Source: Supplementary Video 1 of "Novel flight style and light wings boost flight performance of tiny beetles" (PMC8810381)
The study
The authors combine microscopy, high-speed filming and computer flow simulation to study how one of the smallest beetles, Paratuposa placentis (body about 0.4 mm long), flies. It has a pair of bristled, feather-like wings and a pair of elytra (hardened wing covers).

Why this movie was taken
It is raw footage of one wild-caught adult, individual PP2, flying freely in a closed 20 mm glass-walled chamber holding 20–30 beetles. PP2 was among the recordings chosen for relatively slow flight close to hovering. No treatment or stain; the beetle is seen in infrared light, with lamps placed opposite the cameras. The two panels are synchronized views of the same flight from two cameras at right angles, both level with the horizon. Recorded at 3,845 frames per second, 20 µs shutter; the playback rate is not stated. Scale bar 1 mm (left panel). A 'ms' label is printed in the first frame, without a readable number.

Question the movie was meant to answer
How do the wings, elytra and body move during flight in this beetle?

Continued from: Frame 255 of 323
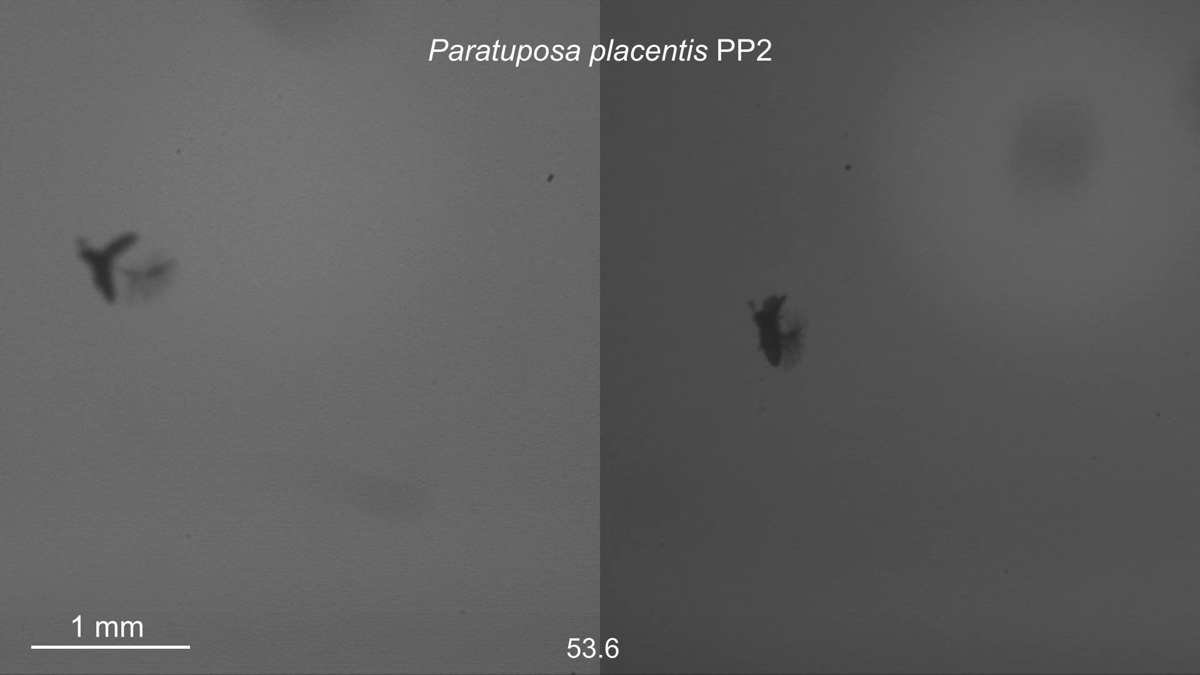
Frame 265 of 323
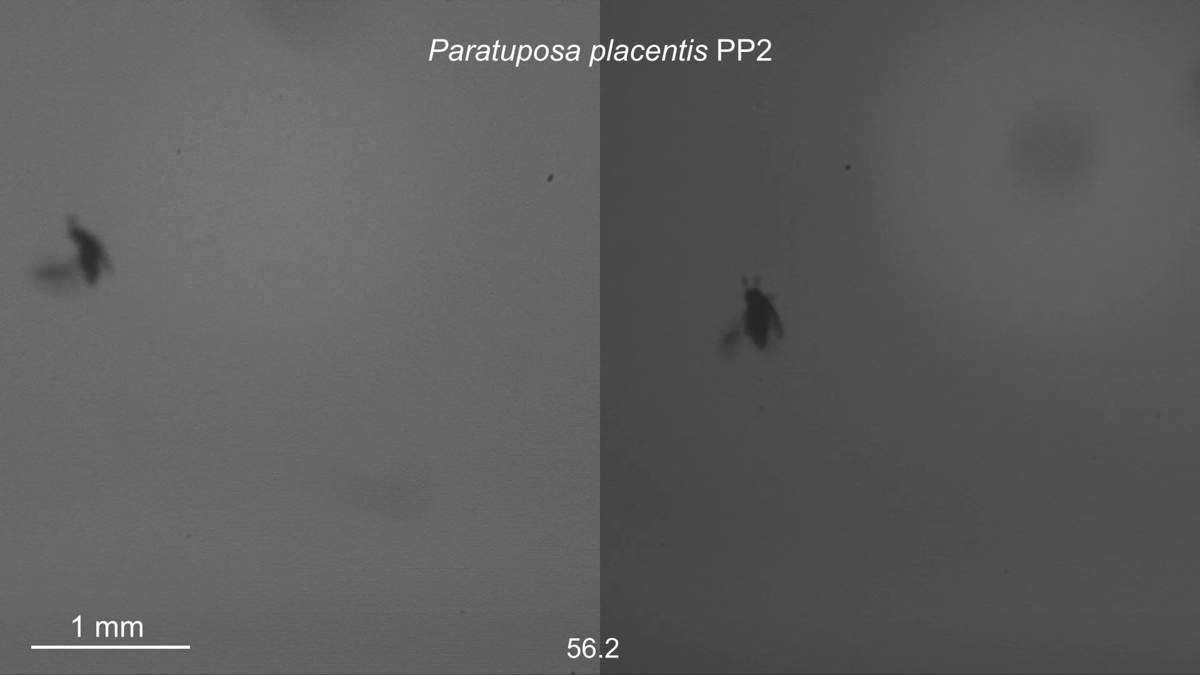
The beetle makes another ventral half-beat and raises its wings much more slowly than it drives them down. Until 54.4 ms the fans rise behind the back at only about 0.2 m/s, then faster to the overhead V at 54.9 ms, 5.7 ms after the last. They spread flat to either side by 55.4–55.7 ms and lie low ventrally, broad side in view, by 56.2 ms. Using the earlier blade width, the early rise has a Reynolds number of only about 3, against 10–20 in descent. The more viscous the flow, the less slowing helps over a whole stroke, because weaker drag acts for longer. Edge-first travel and close pairing therefore probably matter most in recovery.

The elytra stay near 95–100° to the V, then fold to about 75° at 55.4 ms, 50° at 55.7 ms and 15–20° by 56.2 ms. Meanwhile the trunk turns head-up by about 20°, starting late in the rise, so cancellation again looks partial. It climbs about 0.1 mm and drifts ventrally.

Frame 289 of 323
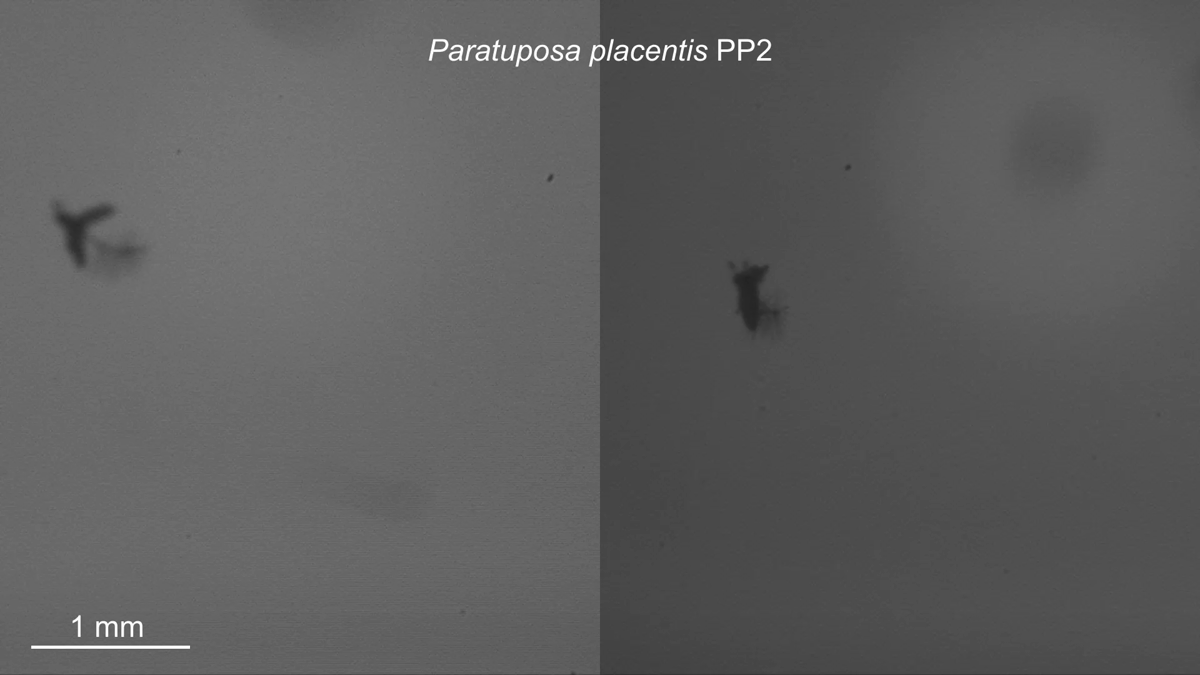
The beetle makes another dorsal half-beat, and its body travels far slower than its wings. The bristled wings rise steeply on the ventral side at 57.2 ms, spread flat to both sides of the trunk at 58.3 ms (5.8 ms after the last flat posture), then bring their fans together behind the back with the broad side in view. The climb, about 0.1 mm, together with the drift in both views gives a body speed near 0.05 m/s, against nearly 1 m/s for the wing tips earlier. Stroke speed and wing orientation therefore probably set the drag, with little contribution from forward travel, as expected near hovering.

The elytra open from about 35–40° to 80° as the wings cross, reaching about 95° as the trunk tips head-down by roughly 10–15°. This again suggests partial counterbalancing.

The final posture is then held unchanged with no clock reading. This is almost certainly frozen playback, so it does not show a pause in the wingbeat.

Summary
*Paratuposa* flies by rowing two bristled wings through air whose viscosity makes drag useful. Over about 59 ms it makes roughly ten wingbeats with a period near 5.75 ms (about 174 per second). In each beat the wings descend twice, once behind the back (around 12, 29.4 and 46.8 ms) and once on the belly side (around 9.4, 15.1 and 38.2 ms). The fans travel broadside in descent, then turn steep and rise nearly edge-first, probably at lower drag. At each low reversal they appear close together (30.9, 44.7 ms). The trunk's climb speeds up twice per beat, to about 0.05–0.065 m/s with each descent, and slows to about 0.03 m/s late in each rise, as expected if both descents support weight.

The elytra beat once per cycle, opening to about 100° as the wings swing dorsally and folding to about 10–25° as they swing ventrally. They thus rotate against the wings. The steep, head-up trunk rocks by about 25° in each beat. The beetle climbs about 2.3 mm and drifts about 2.6 mm in the first view and 1.8 mm in the second, roughly 3.2 mm horizontally and largely ventrally.

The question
The movie answers how the parts move fairly clearly, and why only partly. The wings follow a wide loop resembling a figure of eight, with two broadside descents and two steep recoveries. The elytra swing through roughly 80° in each beat, opposite to the wings, while the trunk pitches much less. Frames 110 and 221 show wings ventral with elytra nearly closed; frames 168 and 289 show wings dorsal with elytra wide open. The descents between these extremes appear in the sequences ending at frames 89 and 101.

Counterbalancing by the elytra fits this timing, and a review describes featherwing elytra as inertial brakes on body oscillation [PMC9975656]. The movie itself measures neither mass nor force and has no comparison without elytral motion. The trunk stays nearly steady while the elytra open, then tips head-down, whereas its head-up turn overlaps their closure, so any cancellation is partial. Exact wing paths and twist need three-dimensional reconstruction, since the body sometimes hides a wing.

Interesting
The wings come together at both reversals and seem to stay close early in the rise (frames 168, 221). Claps above and below the body are known in featherwing beetles [PMC7547253], and simulated paired bristled wings moving edge-first each meet about 40% less drag than a single one [PMC9239992]. The study's rendered model of this individual keeps the fans parallel at both reversals, closer dorsally than ventrally. I am fairly sure of the pairing and unsure of its effect here. Flow simulation with paired and separated wings would test it.

The elytra, on a different thoracic segment, keep the same sequence with the wings in every beat. In most beetles elytra are moved passively through the link between the two segments [PMC9975656], so shared thoracic deformation is likely, but synchronized muscles remain possible. Micro-CT of muscles and hinges, and gently moving one pair in fresh specimens, could separate these.

The flight path steepens. Horizontal speed over both views falls from about 0.07 m/s before 16 ms to about 0.04 m/s after 31 ms, while the climb rises from about 0.03 to 0.045 m/s, taking the path from roughly 23° to 48° above horizontal. The beetle may be redirecting force upward; passive loss of momentum to drag could explain the slowing but not the faster climb. I am fairly sure of the change in this flight, not of its cause. Comparing stroke symmetry with body acceleration across many flights would help.

